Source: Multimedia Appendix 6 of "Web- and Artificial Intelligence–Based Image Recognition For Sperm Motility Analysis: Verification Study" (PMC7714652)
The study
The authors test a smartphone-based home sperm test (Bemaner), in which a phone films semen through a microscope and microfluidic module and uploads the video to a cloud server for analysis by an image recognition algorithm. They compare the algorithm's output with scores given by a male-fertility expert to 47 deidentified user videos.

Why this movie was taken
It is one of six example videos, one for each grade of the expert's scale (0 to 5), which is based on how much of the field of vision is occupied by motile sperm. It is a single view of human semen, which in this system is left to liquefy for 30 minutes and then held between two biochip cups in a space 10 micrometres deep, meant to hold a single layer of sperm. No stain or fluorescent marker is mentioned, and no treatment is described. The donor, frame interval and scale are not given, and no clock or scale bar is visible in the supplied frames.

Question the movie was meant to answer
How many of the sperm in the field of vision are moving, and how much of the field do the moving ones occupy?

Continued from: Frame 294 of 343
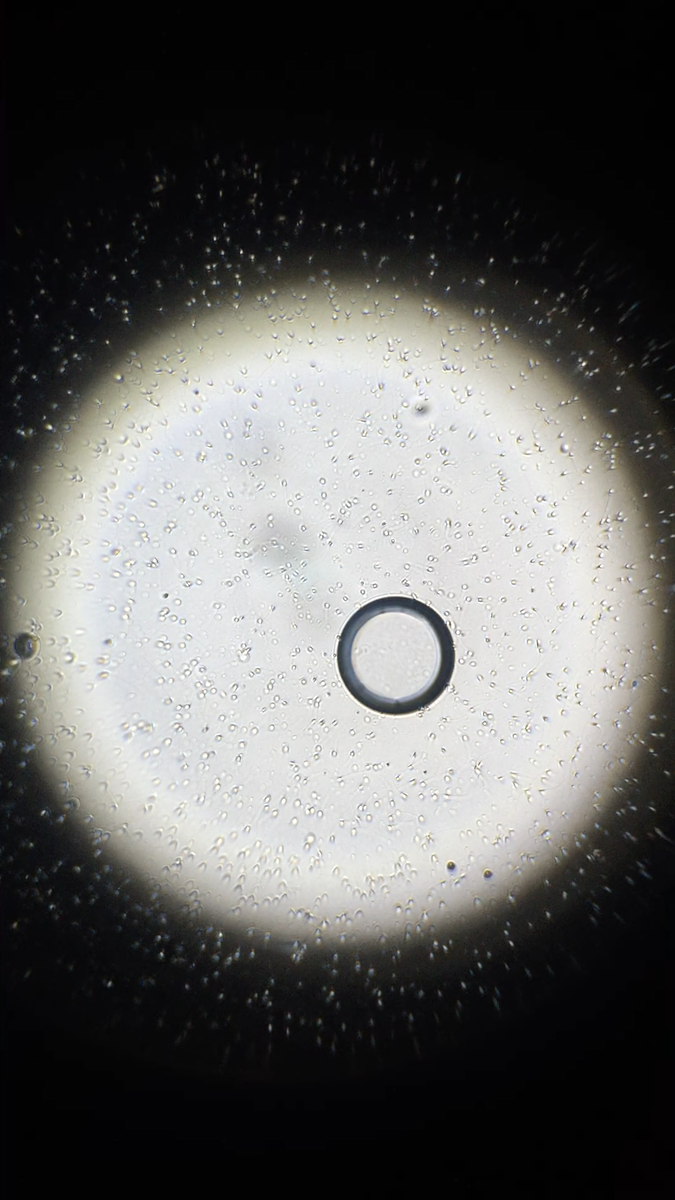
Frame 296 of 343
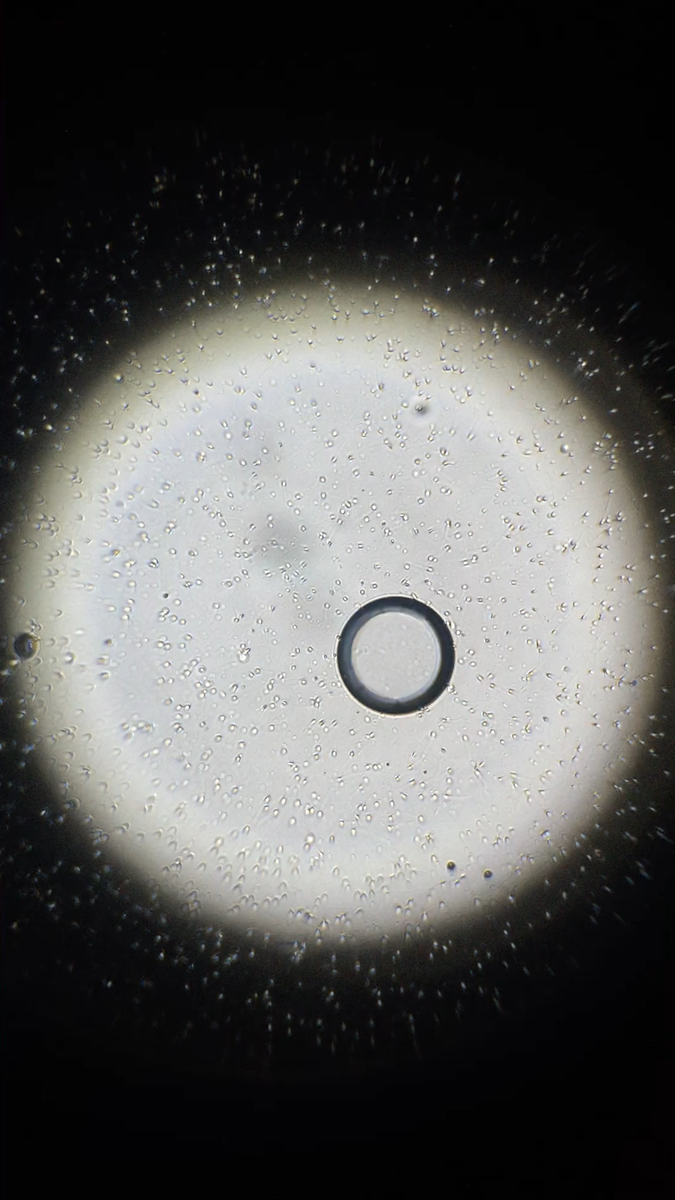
The sperm population did not visibly change its behaviour over these two frames: nearly all heads, including those along the bubble's rim and in the dense lower-left group, can be matched one to one in almost the same places. The slight dimming of the lit field is probably the camera adjusting exposure, not a change in the cells.

This stillness is not evidence of immotility. At the guessed 30 frames per second, the interval is about 0.07 seconds. A sperm progressing at 25 to 50 micrometres per second would advance only about 2 to 3 micrometres, less than one head length, and the slow current would move cells far less. From other work, human sperm flagella beat roughly 10 to 20 times per second, so an active tail could complete about one dynein-driven beat here, but the tails are too faint to show it. The motile share remains uncounted.

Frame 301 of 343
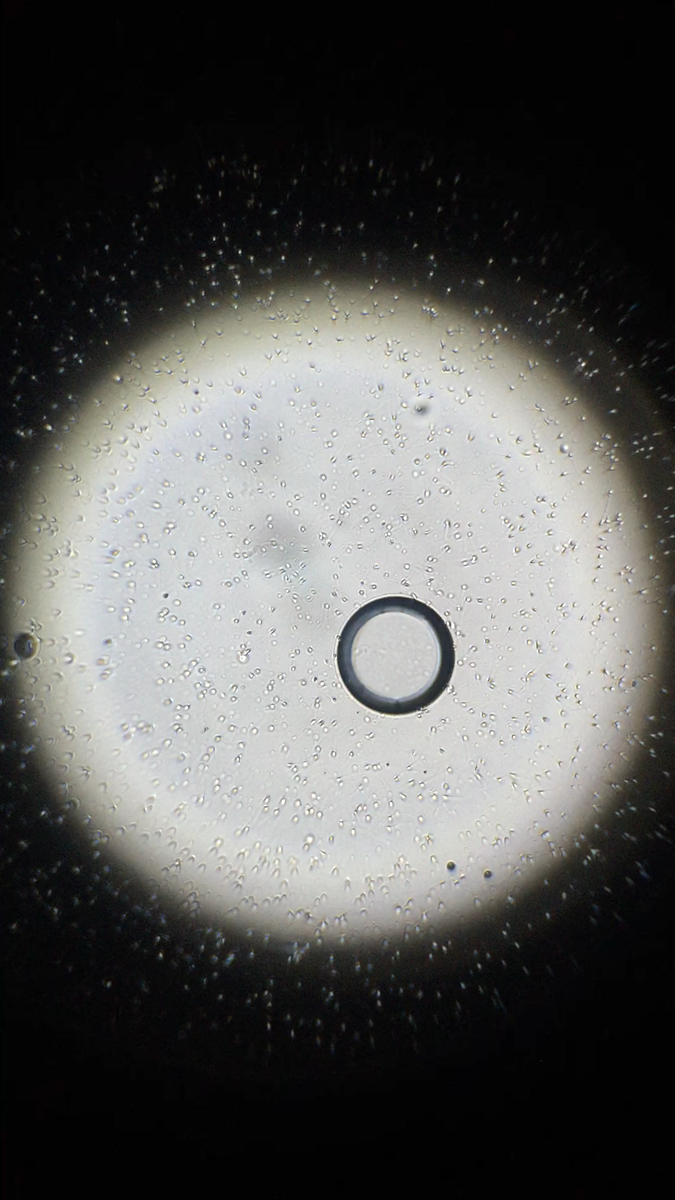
Most sperm beside the bubble and toward the right of the lit field make little or no headway over these five frames, while a few heads above and to the left of the bubble probably take small steps against their neighbours. The rounded bodies beside and below the bubble and the bright cell at the upper right show no clear displacement, as expected if the current still moves cells about one head length per 60 frames.

Drift and shear are therefore almost negligible here, which makes this interval a cleaner test of swimming than the long gaps. At the guessed 30 frames per second, a progressive sperm at 25 to 50 micrometres per second would advance about 4 to 8 micrometres, around one to two head lengths. The many heads that hold their spacing are thus probably slow or non-progressive, though their flagella may still beat. That supports progressive swimmers being a minority, but the total motile share remains uncounted.

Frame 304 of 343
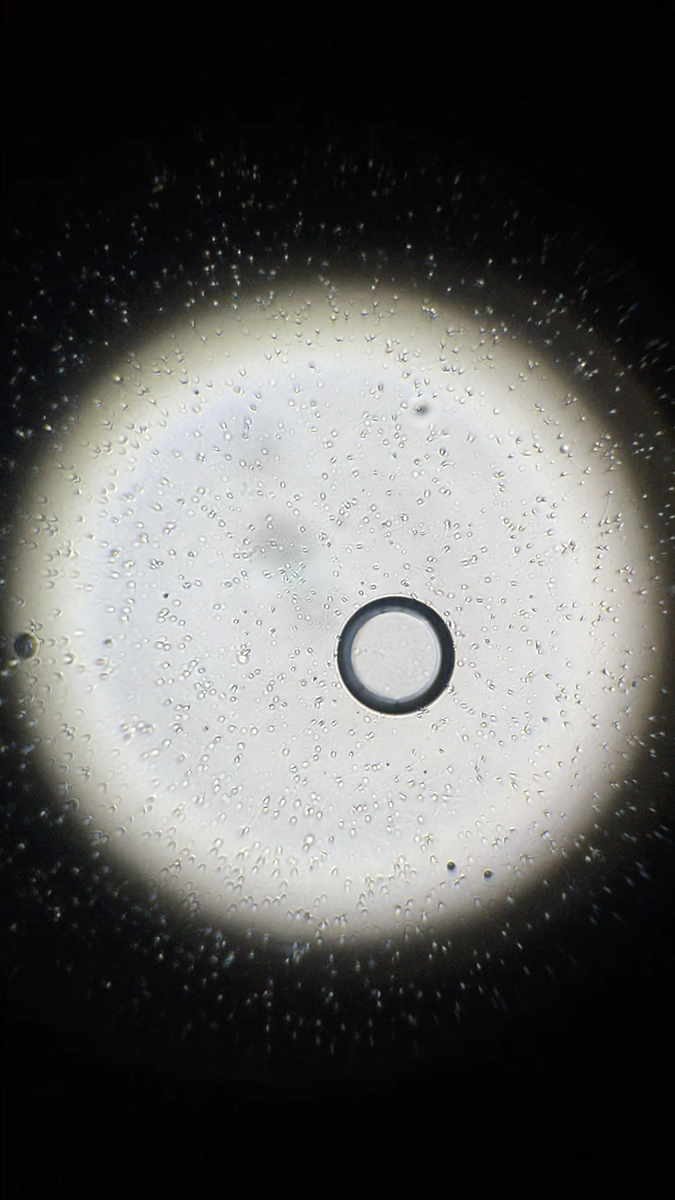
The sperm population shows no clear change over these three frames. Heads along the bubble's rim, in the small groups above and to its left, and in the dense lower-left group can nearly all be matched to the same neighbours, and the rounded bodies have not measurably drifted. Any steps by single heads are too small to separate from flicker.

At the guessed 30 frames per second, about 0.1 seconds has passed, so a progressive sperm at 25 to 50 micrometres per second would gain only 2.5 to 5 micrometres, at most about one head length. Slow swimmers and stationary cells therefore still look alike. From other work, each tail beat also swings the head sideways by a few micrometres, so some tiny shifts could be wobble from a cell beating in place. This interval neither strengthens nor weakens the view that progressive swimmers are a minority, and the motile share remains uncounted.

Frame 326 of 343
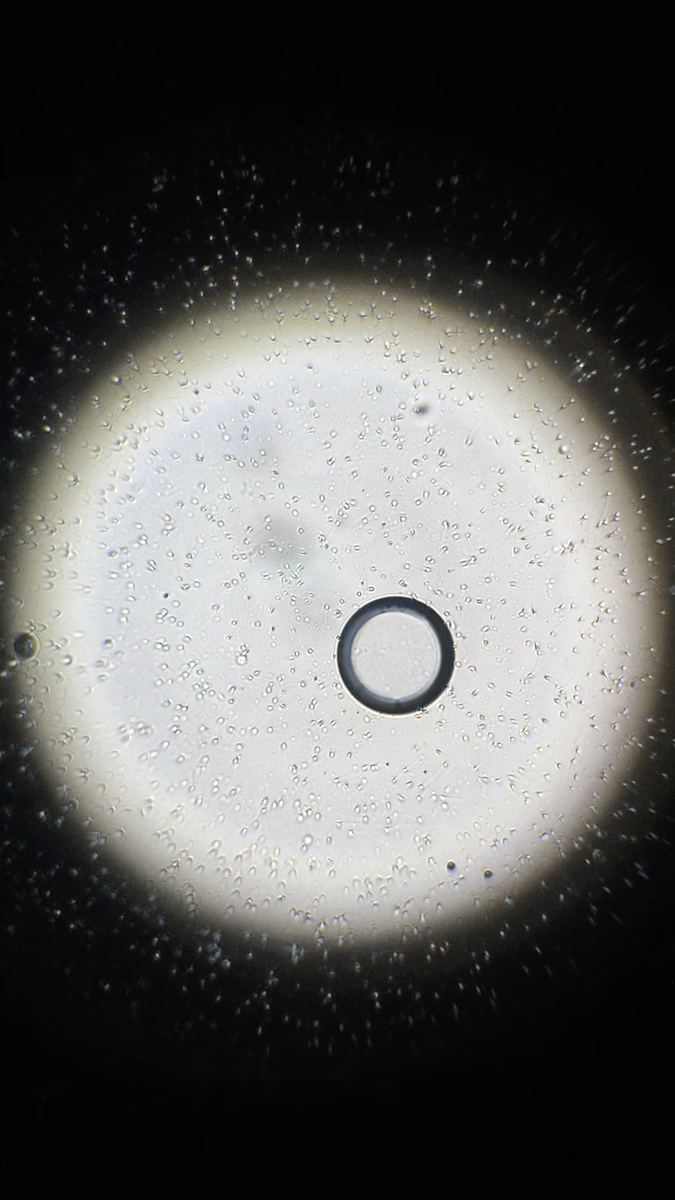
The current slackens while sperm with different behaviours go on sharing the same fluid. The rounded bodies beside and below the bubble creep only about a sixth of a head length down and to the left, roughly half the earlier pace. With so little drift and shear, independent movement is easier to see. Above and to the left of the bubble a few heads move stepwise into new arrangements, while most others among them, and nearly all of the dense lower-left group, keep their neighbours.

At the guessed 30 frames per second, about 0.7 seconds has passed. A sperm progressing at 25 to 50 micrometres per second would gain roughly 18 to 37 micrometres, several head lengths, so the heads that hold their arrangement are probably slow, non-progressive or immotile. Because they lie among swimmers, a general lack of fuel or a toxic medium is an unlikely explanation. Differences between cells, such as axonemal defects, poor mitochondrial function, incomplete epididymal maturation or death, or sticking to the wall, fit better. The movie cannot choose among these.

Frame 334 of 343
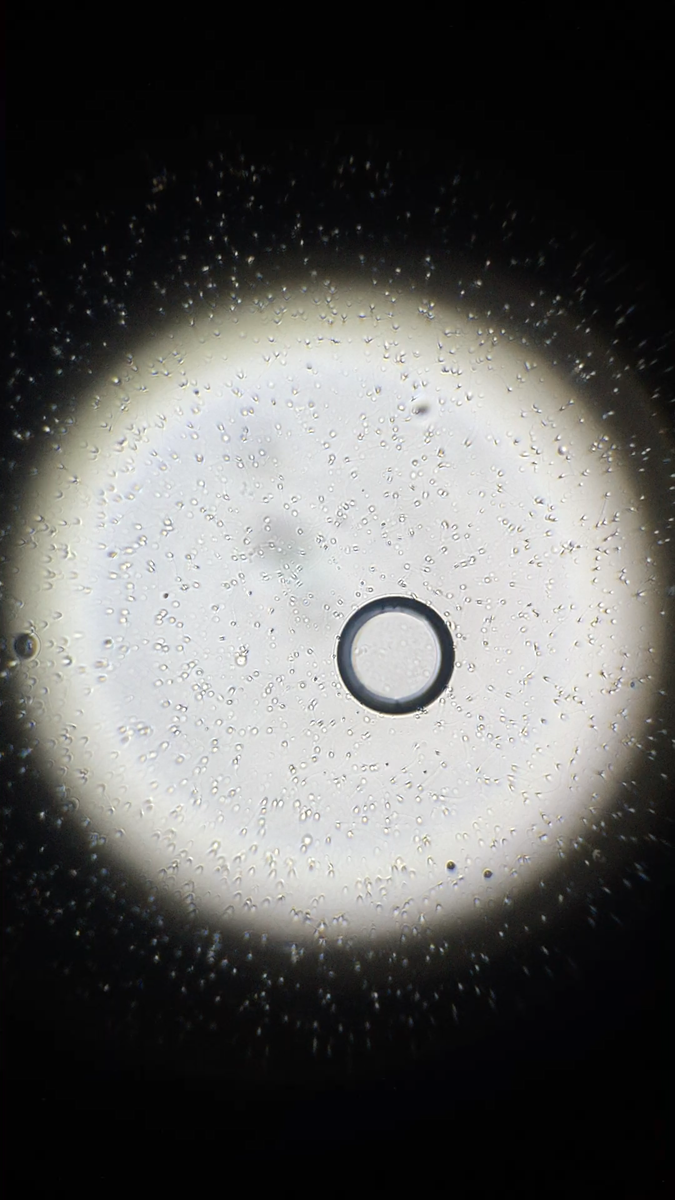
Most sperm in the lower left of the lit field make no measurable progress over these eight frames, while a few single heads between them probably take small steps against their neighbours. The rounded bodies show no clear drift, so the current contributes almost nothing over so short an interval.

The tight cluster of heads at the left of this region keeps both its shape and its orientation. Sperm that beat vigorously while stuck together usually shake or turn their clump, as seen in agglutinated samples, so violent beating is unlikely here. Earlier in the movie this cluster drifted with the current and slowly opened out, turning from upright to lying across the field over about two hundred frames. Shear could produce so slow a turn without any beating, but weak beating by its members could too. The cluster is thus probably inactive cells lying or sticking together rather than active cells agglutinated, and it is not fixed to a wall. The interval fits progressive swimmers being a small minority.

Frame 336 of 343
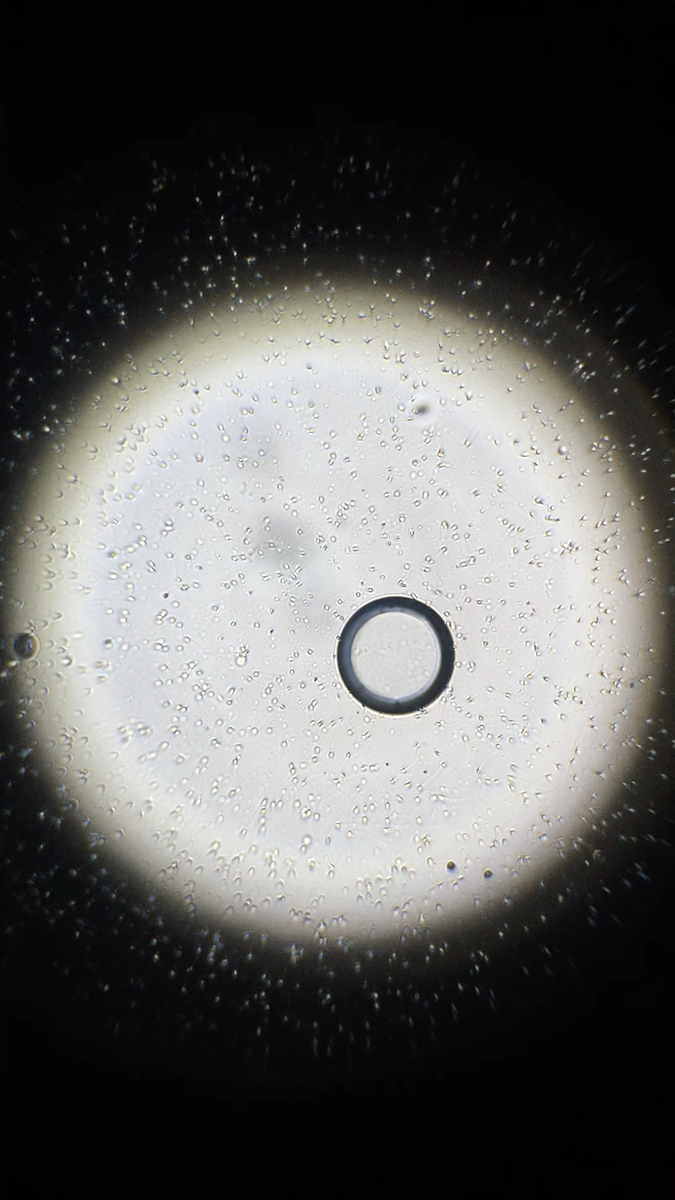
The sperm population shows no clear change over these two frames. In the upper left of the lit field nearly every head can still be matched to the same pairs and small groups, and the rounded bodies have not measurably drifted. Any differences between single heads are no larger than flicker.

At the guessed 30 frames per second, only about 0.07 seconds has passed, so even a progressive sperm would advance less than one head length. The match therefore cannot separate swimmers from stationary cells, and it does not suggest that dynein-driven beating has stopped. It also adds nothing on the left-hand cluster, whose members could beat weakly without visibly moving it in so short a time. Progressive swimmers still look like a minority, on the evidence of the longer intervals.

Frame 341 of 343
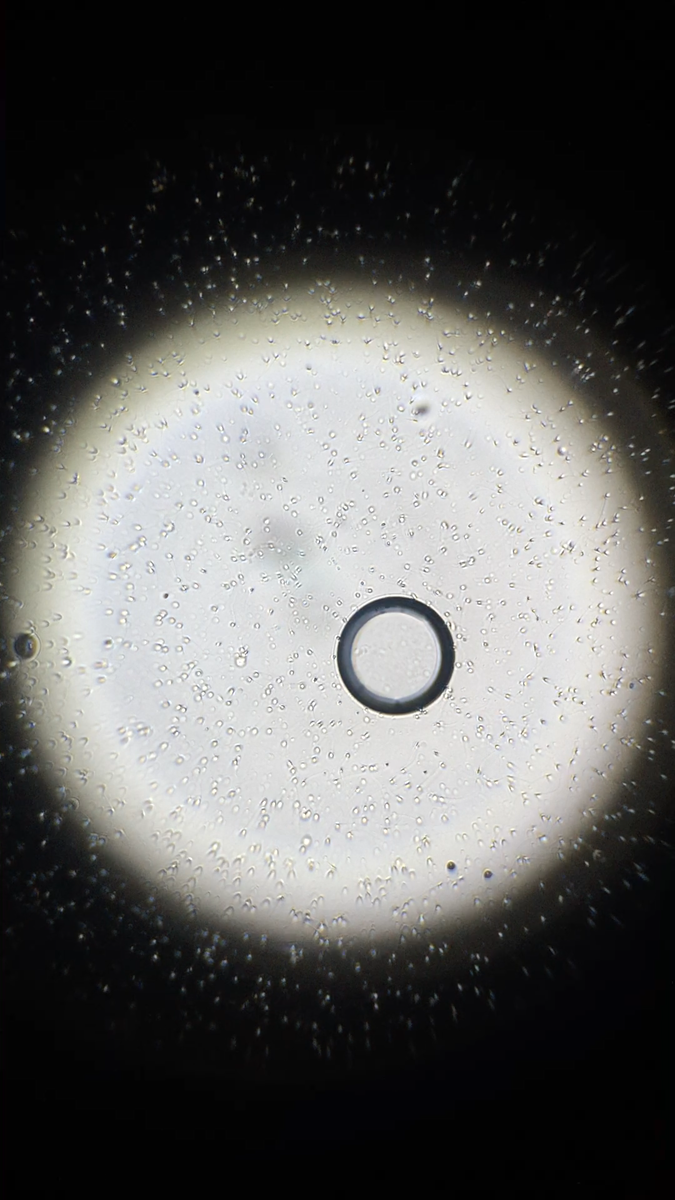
The sperm population shows no clear change in swimming over these five frames. In the upper left of the lit field, most heads keep the same pairs and small groups. A few single heads may shift by less than a head length, but over so few frames they are hard to follow above the flicker. The rounded bodies beside and below the bubble hardly move, so the slow current adds almost nothing here.

At the guessed 30 frames per second, a progressive sperm at 25 to 50 micrometres per second would advance about 4 to 8 micrometres, roughly one to two head lengths. The steady heads are therefore probably slow, non-progressive or immotile.

The half second leading up to this frame gives a firmer view than five frames can. Of about 350 bright heads followed, about 3 percent gained more than half a head length on the drift, about the same share as earlier. Progressive swimmers are a small minority, though fast or faint cells that could not be followed would raise the share somewhat.

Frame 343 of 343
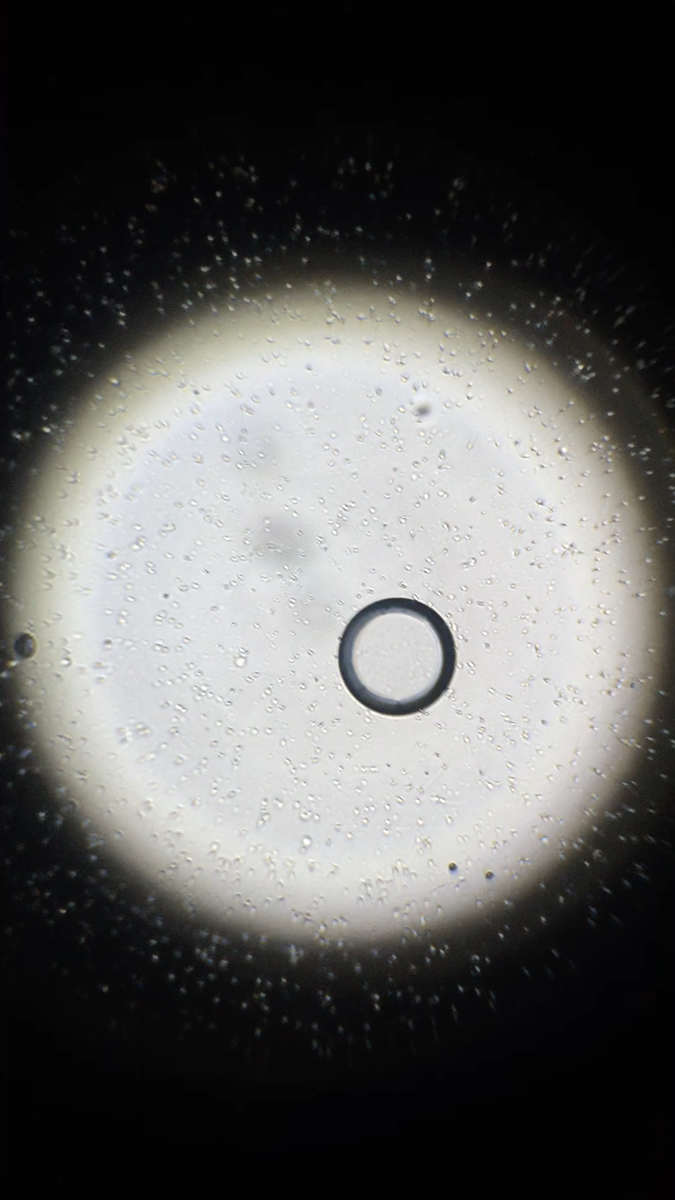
The sperm population shows no clear change in swimming over these last two frames. The heads suddenly look fainter and smeared almost everywhere at once, and the bubble is nudged by a tiny step. The phone refocusing or being moved explains this, so the fading does not mean that cells have died, left the layer or stopped beating. Most heads can still be matched to the same neighbours, and the rounded bodies have not measurably drifted. At the guessed 30 frames per second, even a progressive sperm would advance less than one head length.

Taken together, the movie shows plentiful sperm carried by a slow, weakening current, with only a few swimming through it. Neighbours rearranged over longer gaps mainly because cells at different depths were carried at different speeds. In any half second only about 3 to 5 percent of the bright heads that could be followed made clear headway of their own. A few swimmers trailed visible tails, while several drifting cells carried tails that kept the same bend, so at least some of the majority are immotile rather than beating in place.

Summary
Human sperm swim when dynein, using ATP, slides axonemal microtubules and bends the flagellum. Here, plentiful sperm in liquefied semen show two kinds of movement. A slow current carries the layer: between frames 1 and 343, the rounded bodies beside and below the bubble travel about six head lengths down and to the left, and the lower-left sperm group drifts with them. The current weakens gradually, to roughly half its first speed in the last 40 frames. The bubble stays fixed, probably pinned by the walls. Cells separate mainly along the flow and hardly across it, and 5 to 10 percent do not move at all. That is shear in a shallow layer, with some cells stuck to a wall, and it explains most changes of neighbour over long gaps.

The kymograph, taken through the right-hand margin, agrees. Most sperm there leave long, smooth, gently sloping streaks. A few leave short, jagged tracks, for example near frames 109–118, 132–149, 172–190 and 245–268, and the frames show swimmers crossing the line at those times. Such tracks recur through most of the movie, so motility shows no clear collapse. The dimming from frame 296 and the blur from frame 342 are camera effects. If the rate is 30 frames per second, a guess, the movie lasts about 11 seconds.

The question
After subtracting the drift, about 3 to 5 percent of the roughly 300 to 350 bright heads that can be followed over 15 frames gain more than half a head length on the current. Places where anything moves independently over 20 frames make up about 3 to 4 percent of the lit field. Both figures are estimates: about a quarter of bright heads could not be followed, and faint or fast swimmers are undercounted, so the true share could approach a tenth. Taking a head as about 5 micrometres long, the fastest swimmers make only about 20 micrometres per second at the guessed rate. The upper left holds no more swimmers than elsewhere in the upper field.

The companion examples carry grades 0 to 3 and 5, so this should be the grade 4 example. Yet in the grade 3 example, measured the same way, about 30 percent of followed heads swim and about 17 percent of the field moves. The grade therefore does not seem to follow independent swimming alone.

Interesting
1. Few sperm swim in a sample that should carry a high grade. The grade may have counted drifting cells as motile, or may reflect how crowded the field is; both are guesses. I am confident that independent swimmers are few in this clip, but not why the grade is high. Rescoring the videos after drift subtraction, or in a sealed chamber without flow, would test this.

2. Several drifting sperm carry visible tails that keep the same bend for about a second, beside swimmers with trailing tails (frames 1–31, 121–145, 211–235). These cells are probably immotile rather than beating in place. They could be dead, short of ATP or axonemally defective. Eosin or propidium iodide would identify dead cells, hypo-osmotic swelling would test membrane integrity, and electron microscopy would show dynein arms.

3. A cluster at the left of the dense lower-left group drifts with the flow and slowly turns and opens between about frames 31 and 241. Shear could turn a clump of inactive cells, but weak beating could too. Confidence is moderate. A mixed antiglobulin test would look for antisperm antibodies, and high-speed imaging would show whether its tails beat.

4. Rounded bodies larger than sperm heads drift without visible swimming. They may be leukocytes, which could expose sperm to reactive oxygen species, or immature germ cells, suggesting premature shedding. Confidence is low, since droplets are possible. CD45 and peroxidase staining would identify leukocytes, and Papanicolaou staining would help recognise germ cells.

